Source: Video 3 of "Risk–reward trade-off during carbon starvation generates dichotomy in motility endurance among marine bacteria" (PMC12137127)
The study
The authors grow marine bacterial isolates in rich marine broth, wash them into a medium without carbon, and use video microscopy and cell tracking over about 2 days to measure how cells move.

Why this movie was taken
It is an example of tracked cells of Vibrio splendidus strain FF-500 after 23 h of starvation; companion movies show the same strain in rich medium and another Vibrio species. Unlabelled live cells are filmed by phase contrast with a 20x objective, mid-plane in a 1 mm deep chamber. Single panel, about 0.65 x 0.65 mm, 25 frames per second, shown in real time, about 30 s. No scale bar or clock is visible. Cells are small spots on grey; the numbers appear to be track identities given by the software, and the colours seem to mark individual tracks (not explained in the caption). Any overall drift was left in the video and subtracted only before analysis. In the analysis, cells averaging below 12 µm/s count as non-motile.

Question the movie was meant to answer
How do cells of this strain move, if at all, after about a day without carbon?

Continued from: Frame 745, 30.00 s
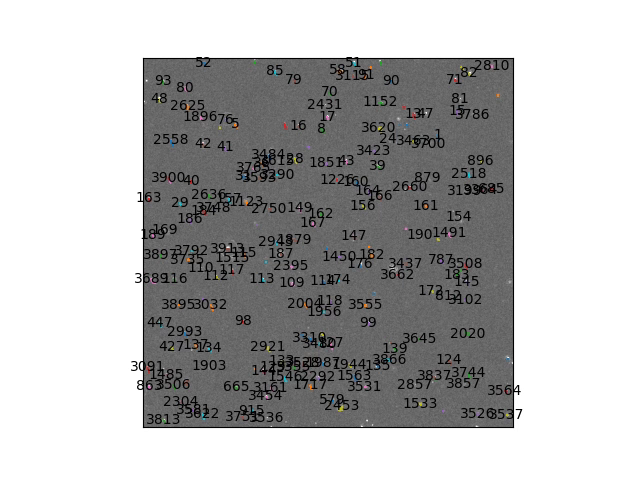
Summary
A swimming vibrio uses ion motive force, usually sodium, to rotate a polar flagellum. That lets it search for nutrient patches, at a cost that starvation makes harder to meet. After 23 h without carbon, these cells stayed dispersed in the liquid and showed no evident propulsion. By 2.34 s, well-separated cells had shifted together by 5 to 10 µm, and this drift of a few µm/s continued to 30 s. Many original cells stayed trackable throughout. Cells 1 and 5 ended about 120 to 125 µm from their starting positions, and cell 162 only about 50 µm, nearly all in a shared direction. These differences were steady from start to end, so they were not the random jitter of single intervals. No clear run, reversal or flick appeared, and no drawn track mark exceeded about 30 µm. Short streaks near 6.8 s and later marks stayed local, and most new numbers replaced lost ones almost in place, so neither shows swimming. A drifting cell gains little fresh water by moving with its surroundings and probably depends mainly on diffusion. The movie does not show why propulsion is absent.

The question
After about a day without carbon, nearly all followable cells of this strain do not swim; liquid carries them. The movie answers this clearly for those cells. Persistent individuals move in a common direction at roughly 1 to 5 µm/s from 0.00 to 30.00 s, below the 12 µm/s cutoff even with drift included. The companion movie of the same strain in rich medium shows what swimming would look like: about thirty track marks longer than 30 µm at any moment, some well over 100 µm, against practically none here. For the whole population the answer is partial: briefly detected cells could include rare or feeble swimmers, and this is one field at one time point. The contrast with rich medium fits loss of swimming during starvation, but the movie alone shows neither that starvation caused the arrest nor whether motors were shut down, de-energized or lost, or cells had died.

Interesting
1. Cells near one another drift unequally: 162 travels about 50 µm, while 149 and 167 travel about 105 to 110 µm. Among 23 cells followed to the end, speeds along the drift run from about 1.3 to 4.7 µm/s, but motion across it differs by only about 0.2 µm/s (standard deviation). Weak thrust should scatter headings both ways, and diffusion is too slow, so depth-dependent flow is likely (moderate to good confidence; depth was not measured). Killed cells and beads, imaged at several depths, would test this.

2. No motile minority appears, suggesting a nearly uniform response rather than a split between searchers and resting cells (moderate confidence). In a companion movie of starved *Vibrio kanaloae*, two motile cells in a non-motile population leave tracks of up to about 100 µm, so a fast swimmer in focus should have been seen here. One possible cause is flagellar loss: other polar-flagellated γ-proteobacteria shed flagella when nutrients run out, and *V. cholerae* and *V. fischeri* carry the motor relics this leaves (PMC6424402). Flagellar and viability stains, membrane-potential measurements, a starvation time course and carbon re-addition would test uniformity, cause and reversibility.

3. Some objects are detected intermittently, and the haloed object near 1515 drifts passively. They could be defocused cells, starvation-shrunken cells that are harder to detect, or debris (low confidence). Depth stacks, DNA staining and high-magnification sizing would distinguish these.

